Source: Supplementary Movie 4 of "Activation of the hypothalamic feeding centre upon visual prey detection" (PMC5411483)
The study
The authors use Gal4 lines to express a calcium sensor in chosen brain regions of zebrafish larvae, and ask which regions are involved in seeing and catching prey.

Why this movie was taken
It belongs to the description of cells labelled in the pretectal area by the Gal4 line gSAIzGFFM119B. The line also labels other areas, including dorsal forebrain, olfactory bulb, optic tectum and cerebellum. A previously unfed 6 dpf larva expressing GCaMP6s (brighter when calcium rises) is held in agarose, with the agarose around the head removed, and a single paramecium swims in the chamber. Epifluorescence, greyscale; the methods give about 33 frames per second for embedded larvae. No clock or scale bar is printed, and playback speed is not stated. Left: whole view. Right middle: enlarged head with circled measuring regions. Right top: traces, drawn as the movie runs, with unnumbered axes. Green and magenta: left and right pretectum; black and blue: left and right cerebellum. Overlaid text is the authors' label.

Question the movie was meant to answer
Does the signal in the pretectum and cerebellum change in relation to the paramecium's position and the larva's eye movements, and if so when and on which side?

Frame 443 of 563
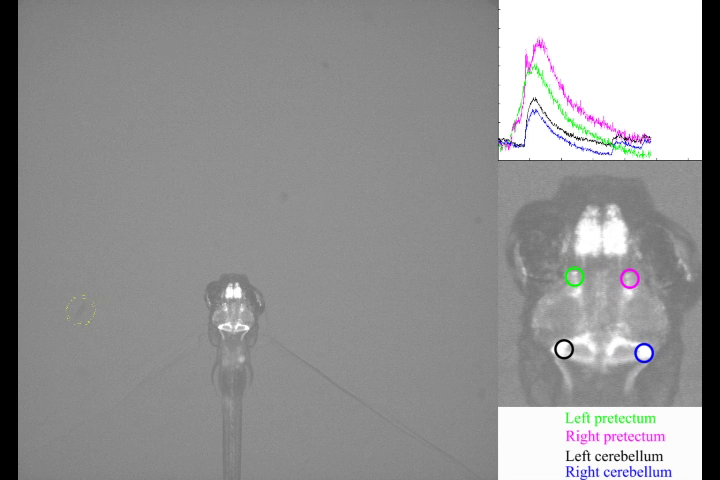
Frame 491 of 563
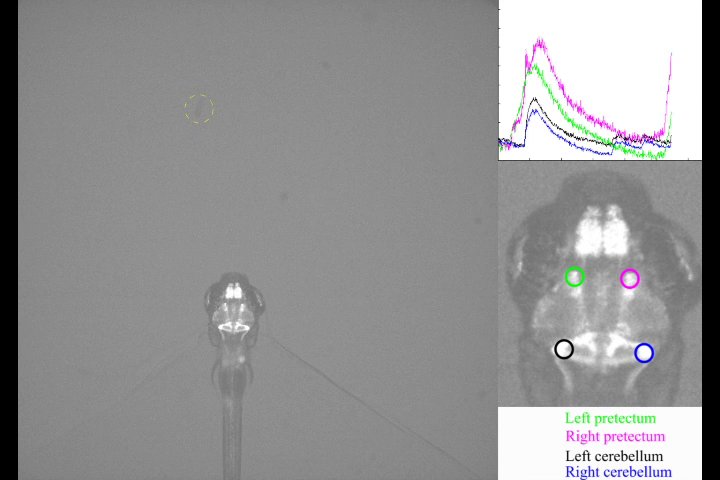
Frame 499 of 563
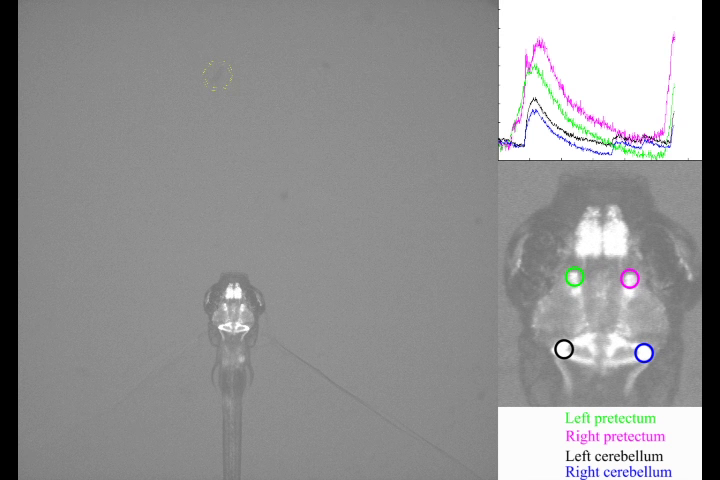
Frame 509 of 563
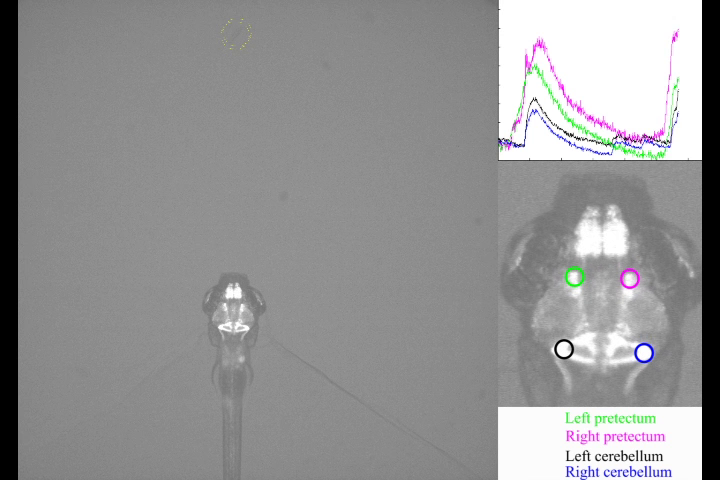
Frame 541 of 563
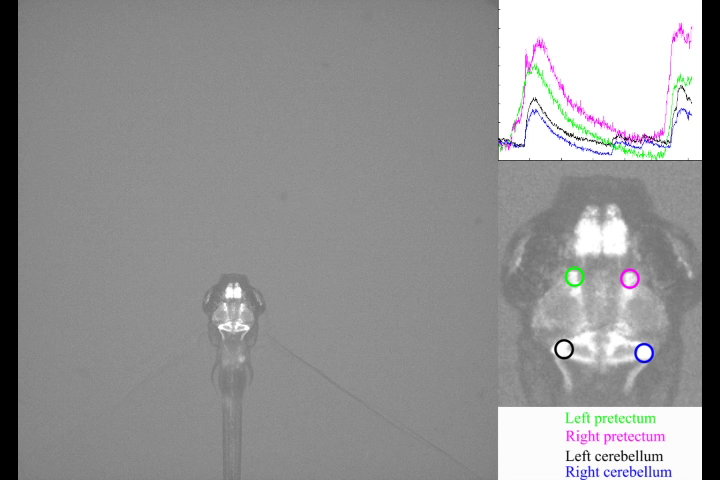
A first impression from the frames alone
Tectum registers lateral prey about a second before the pretectum switches on. Seen: a front-lateral patch of the right tectum brightens from about frame 440-450. The right pretectal trace stays flat until about frame 474, when prey has come to about 45° left, then climbs steeply. Established: retinal axons cross, so both structures on the right receive left-eye input. Inference: the labelled pretectal cells are not simply reporting that prey is visible. They may need a frontal position, a certain motion across the retina, or a permissive signal arriving through the tectum or from hunger/arousal circuits. Distance alone does not explain the silence, because prey was farther away when the first hunt's pretectal rise began. The abrupt onset after a silent second looks more like a gate or threshold than a graded position signal.

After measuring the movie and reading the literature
Tectum sees side-on prey before pretectum fires
In the few approaches we could measure, when a paramecium swam in from the side the fish larva's visual midbrain brightened first, and the nearby "prey detector" cells rose strongly on both sides only once the prey was nearly in front.

A paramecium swims up the larva's left side and round to the front. The first reader saw the right tectum brighten about a second before the right pretectum and suggested a gate.

The tectal part holds. The signal starts at the right tectum's lateral edge with prey near -109 deg and is front-medial by -77 deg, as a visual map predicts. The front patch starts at frame 440, CI 437-443. The pretectal silence does not hold: the right pretectum ramps weakly from 444, CI 437-449, and survives surround subtraction. What lags is the steep phase. At 474, prey at -33 deg, the slope rises about tenfold and the left pretectum starts too. Eyes move only at 490. The 34-frame lag is about 1 s if playback is one-to-one, which is unstated.

Tectum first, steep pretectum later: 2 of 2 side approaches with fitted onsets. In Movie 5, without convergence, the left tectum starts at 527 as prey enters at +121 deg, the left pretectum at 607-609, near +30 deg, and the right at 611. Movie 9 gives the same order without a fit. In the one approach that was frontal throughout, both start together. Two or three larvae are involved.

The most ordinary reading is that the tectum covers the side while 119B cells prefer the front, which the paper plots. This cause is inferred. A position-only model was not run, and azimuth, size and speed cannot be separated here. Distance or angular speed alone fails: prey had passed its nearest and fastest points.

Several results go against simple tuning. Both pretecta rise nearly together in 3 of 3 side approaches. The left pretectum was driven harder by prey on its own side at -20 deg than on the opposite side at +20 deg, though nearer. In Movie 5's first pass prey sat near 27 deg for some frames before the rise, and on its first entry a right pretectal bump occurs with prey left and behind, amid movement. The early ramp is absent in Movie 5, so two stages appear in 2 of 3.

Tectal brightening is also not unique to the expected side: a left patch of equal size begins near a jerk at 421, and tectal regions fluctuate without marked prey.

Nearest opened work: the source (frontal tuning) and PMC7561350 (retinotopic prey maps in both areas). What remains is the order and the both-side step, a modest addition. The text's statement that other areas showed no apparent signal does not match tectal changes in Movies 4 and 5. Decisive test: two-photon imaging, fixed azimuths, size and speed varied independently, one eye at a time.

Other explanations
1) Gate or bilateral trigger added to tuning (tectal, commissural, arousal). For: abrupt, near-simultaneous both-side rise in 3 of 3 side approaches. Against: early opposite-side ramp in 2 of 3; in main event 1 left began 5 frames before right (105, 110); S5 fits have CIs about 20 frames wide; binocular entry, blur and slow sensor not excluded. 0.25.
2) Pre-motor signal for eye convergence alone. For: steep phase precedes eye movement by 16 frames in main. Against: S5 is labelled no convergence and has the lag; S9 eyes not tracked. 0.05.
3) Size, distance or angular speed alone. Against: event 1 onset at about 226 px and 0.4 deg/frame; event 2 steep onset at 136 px and 1.9 deg/frame, after nearest (122 px) and fastest (2.35 deg/frame) points. A joint rule with position was not tested. 0.06.
4) Movement or scattered light. Against: registration, surround subtraction, still eyes. May still feed part of the weak ramp. 0.04.

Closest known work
Nearest: PMC5411483 (source, opened): same cells and movie, frontal tuning reported. Left as new: the tectum-to-pretectum order on a side approach and the abrupt both-side step. PMC7561350 (opened, passages): live prey mapped in pretectum and tectum, both opposite-side and retinotopic, rostral = central, caudal = lateral; so lateral pretectal responses are known there, in pan-neuronal imaging at 3.6 Hz, not in 119B cells; in its example fish ipsilateral pretectum did not rise significantly around convergence, which differs from the step here. PMC4386024 (opened, passages): tectal assemblies active before convergence, often over 1 s; tectum only. PMC6783268 (opened, passages): pretectal hunting-initiation cells, virtual prey. PMC6884480 (opened, passages): ipsilateral tectal visual responses and intertectal neurons, a possible reason for same-side tectal signals. PMC4281881, PMC7550190: abstracts only.

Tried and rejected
Rejected: splice; drift or eye movement as cause of the onset; tectal glow as the whole ramp; distance or angular speed alone; a strictly silent second in main and S9. Did not support me: S5 shows no clear early ramp, so two stages are not general; same-side tectal patch in main and same-side tectal rise in S5 (up to +11.6 at 599) show tectal brightening is not confined to the expected side; S5 first entry and first pass do not fit azimuth alone. Not run: position-only model, onset fits for S9, chance rate of tectal patches without prey. The S9 prey finder locked onto the head in some frames and those were ignored. The call budget was spent, so no further test was added.

